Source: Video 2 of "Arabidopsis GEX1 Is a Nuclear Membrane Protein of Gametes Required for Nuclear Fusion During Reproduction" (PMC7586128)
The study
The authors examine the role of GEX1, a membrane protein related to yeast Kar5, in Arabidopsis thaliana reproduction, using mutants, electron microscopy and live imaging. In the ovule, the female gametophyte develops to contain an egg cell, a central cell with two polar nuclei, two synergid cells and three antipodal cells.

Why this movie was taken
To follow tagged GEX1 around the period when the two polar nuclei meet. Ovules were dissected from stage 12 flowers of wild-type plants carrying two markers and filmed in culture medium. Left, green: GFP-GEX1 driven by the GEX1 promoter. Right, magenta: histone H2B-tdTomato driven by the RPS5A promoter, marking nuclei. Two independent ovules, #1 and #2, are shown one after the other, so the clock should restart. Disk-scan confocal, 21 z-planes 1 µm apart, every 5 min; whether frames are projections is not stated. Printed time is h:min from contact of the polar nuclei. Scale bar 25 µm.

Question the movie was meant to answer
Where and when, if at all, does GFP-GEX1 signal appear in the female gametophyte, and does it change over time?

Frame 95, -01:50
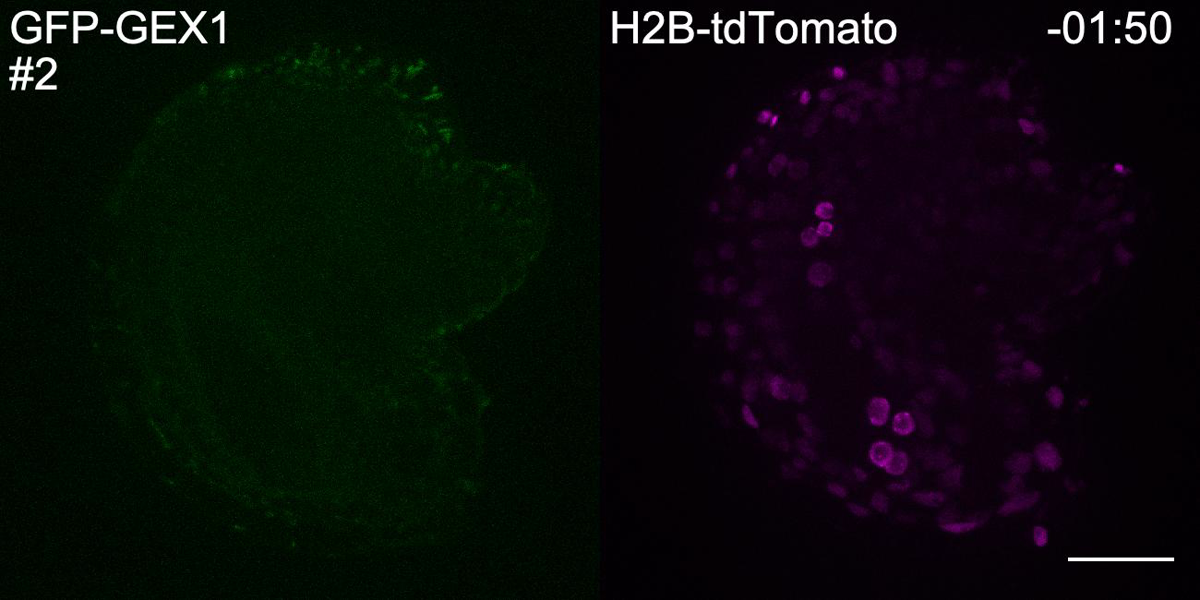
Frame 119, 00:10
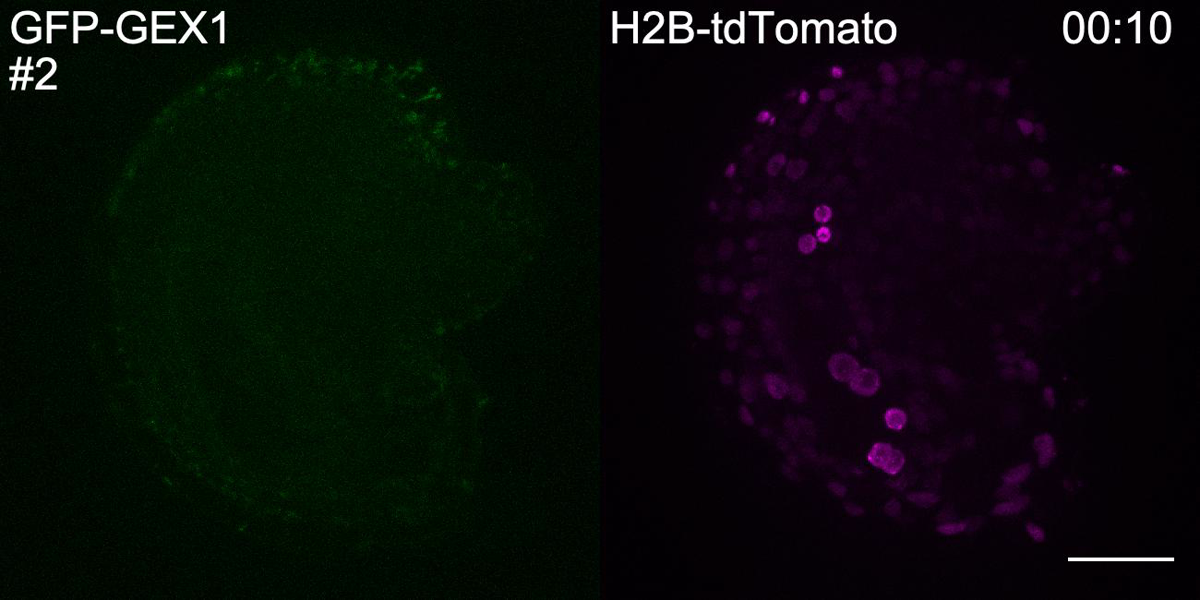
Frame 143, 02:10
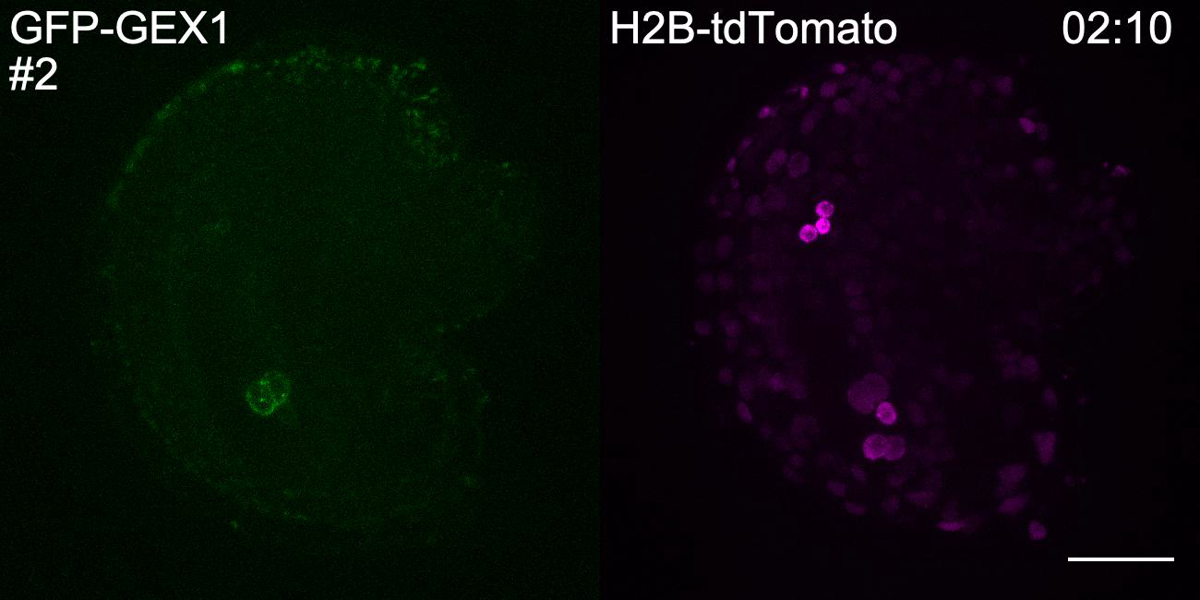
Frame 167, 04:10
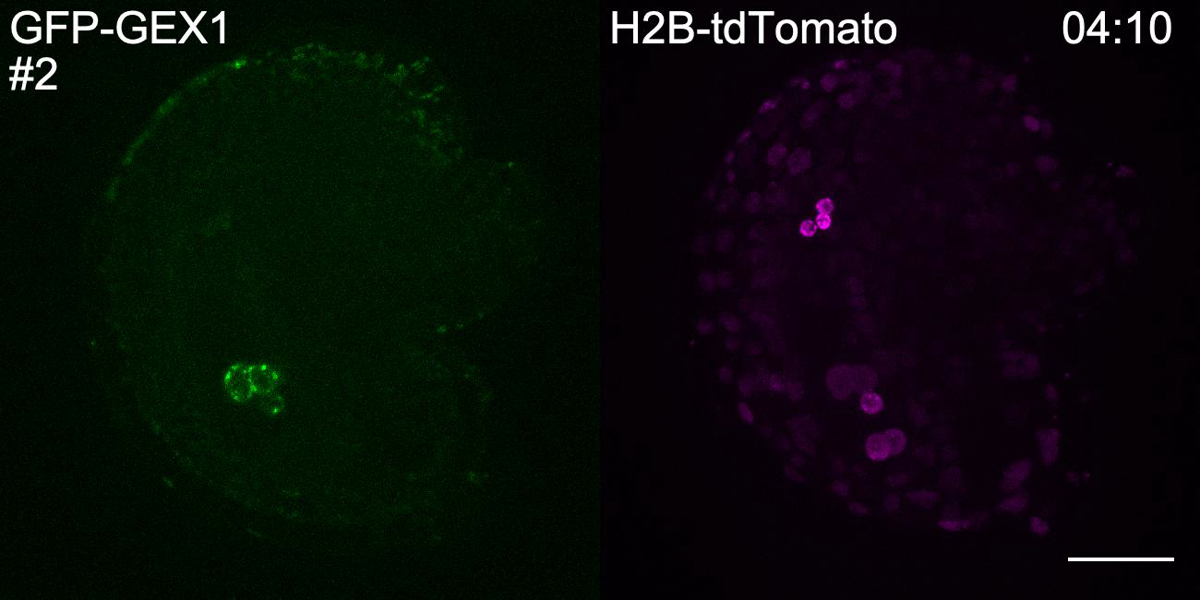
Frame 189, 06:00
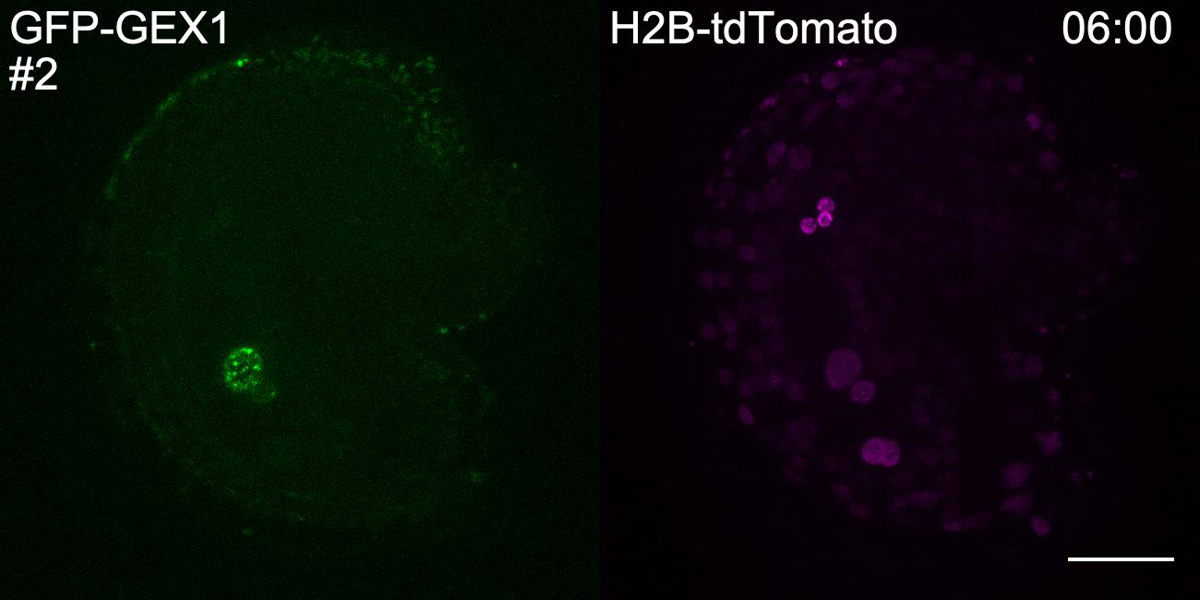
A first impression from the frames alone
Polar nuclei stay two-lobed for over four hours after contact, then become one compact nucleus within about half an hour. Frames: H2B-tdTomato and GFP-GEX1 both show two lobes from contact to about 04:45. The pair is oblong at 05:05 and compact by about 05:25. GEX1 is already visible on both nuclei by about 01:05, so hours of coexistence with GEX1 come before merger. Knowledge: Kar5, the yeast relative, acts at the nuclear envelope during nuclear fusion. Inference: either GEX1 arrival is not rate-limiting and a later step triggers merger, or a narrow bridge forms early and widens abruptly. The rounding at 01:30 that reversed by 01:50 shows that overlap in depth can mimic merger.

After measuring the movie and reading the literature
Paired nuclei wait hours before becoming one
In a developing Arabidopsis ovule the two nuclei of the central cell touch, sit side by side for about four and a half hours with the fusion protein GEX1 on both for most of that time, and then round up into a single nucleus over about an hour.

What cannot be tested comes first. The movie has no z-stacks and both nuclei carry the same H2B label, so it cannot show when membranes or nucleoplasm join. 'Merger' here means shape and loss of the visible GEX1 partition.

The reader noted that the two polar nuclei of ovule #2 stay two-lobed for over four hours after touching, then become one quickly. The pixels support this. The nuclei touch at 00:00 and both markers then show two bodies. The GEX1 partition is clear until 04:20 and not from about 04:30; a two-lobed H2B outline is last seen at 04:50. With the egg nucleus masked, median aspect ratio falls from 1.61-1.69 before 04:25 to 1.41 at 04:30-05:05, 1.22 at 05:10-05:25 and 1.14 afterwards. Rounding thus takes about an hour, not half an hour, and was measured in this ovule only. Overlap in depth can mimic it: at 01:15-01:35 aspect falls to 1.29 and lobes then return. The late shape differs in lasting to the end with no partition.

All four wild-type ovules stay two-bodied for hours after contact: about 2.4 h in main #1, 4.5 h in main #2, 3.2-4.2 h and 3.8-4.3 h in Video 1. Main #1 shows that 'over four hours' is not general.

What sets the timing is unresolved. GEX1 is visible on both nuclei of ovule #2 about 3.5 h before merger, so first appearance is not enough for visible merger. A first measurement suggested that GEX1 levels off 1-2 h before merger in three ovules. Masking the egg nucleus cut this to one of four: Video 1 #2 is flat for about 1.5 h, main #2 rises until about 0.5-0.75 h before merger, Video 1 #1 creeps upward, and main #1 merges during the rise. A GEX1 threshold, a later trigger and a slowly widening bridge all remain open.

The paper gives GEX1 onset relative to contact, not time to fusion. Its Figure 3 shows two ringed lobes to 7:00 and one nucleus at 12:00; Supplementary Figure 2 shows only mature ovules. Susaki et al. (PMC7997040) already report attachment at 3.8 h and fusion at 11.8 h after third mitosis. A 2022 study argues that completion timing across species is not set by GEX1 ortholog activity.

Verdict: real, repeated in 4 of 4 ovules as an hours-long delay, and already known as ordinary polar nuclear fusion. Little is left as new.

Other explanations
1. Early narrow bridge that widens later (about 50%, as a refinement of the main explanation). For: rice polar nuclei joined by bridges with continuous nucleoplasm, as cited in PMC9324357. Against: the GEX1 septum in Video 1 #2 looks complete until about 07:40-07:50, but a sub-micron pore would be invisible. Not testable: both nuclei carry H2B-tdTomato.
2. Overlap in depth mimics merger at 05:25 (about 8%). For: it occurs at 01:15-01:35 in #2 and about 01:00-01:40 in #1. Against: the late shape lasts to the end (30+ min), with no partition in either channel.
3. GEX1 must reach a sufficient amount or clustered state (about 35%, raised after). For: in 3 of 4 ovules merger comes during or shortly after the rise. Against: Video 1 #2 is flat for about 1.5 h before merger, and the two main-movie ovules merge at very different signals (about 31 and 100), though display scaling between ovules is unknown.
4. Culture, light or the GFP tag slows fusion (about 15% as a contributor). For: in vitro ovules and added transgene. Against: Susaki et al. report an even longer gap without GFP-GEX1, but also in culture.

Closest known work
PMC7997040 (Susaki et al. 2021, opened in passages), the nearest: polar nuclei attach at 3.8 +/- 1.1 h (n = 71) and fuse at 11.8 +/- 2.9 h (n = 36) after third mitosis in cultured Arabidopsis ovules. Same: hours between attachment and fusion, with far more ovules. Different: no GEX1 and, in the passages read, no shape kinetics; its mean gap of about 8 h is longer than the 2.4-4.5 h here, perhaps from how 'fused' was scored. What is left as new is only the approximately 1 h rounding in one ovule and the GEX1 level around merger. 
PMC7586128 (source, opened): Figure 3 shows the lobes, no duration. 
PMC9324357 (2022, opened): timing of completion across species is not set by GEX1 ortholog activity; fixed endpoints. 
PMC10609895 (review, opened in passages): sequential membrane fusion. 
PMC4291462 (yeast Kar5p, abstract only): roles in outer and inner envelope fusion.

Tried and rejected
- Thresholding and a neck profile: merged the egg nucleus into the mask after f169; replaced by a tracked egg mask. Frames f171-172 stay poorly segmented (area 1005-1055).
- Compact aspect ratio as proof of merger: rejected, the overlap at 01:15-01:35 gives 1.29.
- Claim that GEX1 levels off 1-2 h before merger in 3 of 4 ovules (disc that could include the egg nucleus): withdrawn after the egg-masked run, which supports it in 1 of 4. In a check early frames of both Video 1 ovules have no value (0-20 min in #1, 0-40 min in #2), and late frames (Video 1 #1 from about f114, #2 from about f327) have the egg mask cutting into the pair.
- Visible half-hour rounding: corrected to about 1 h.
- A check failed on a missing module.

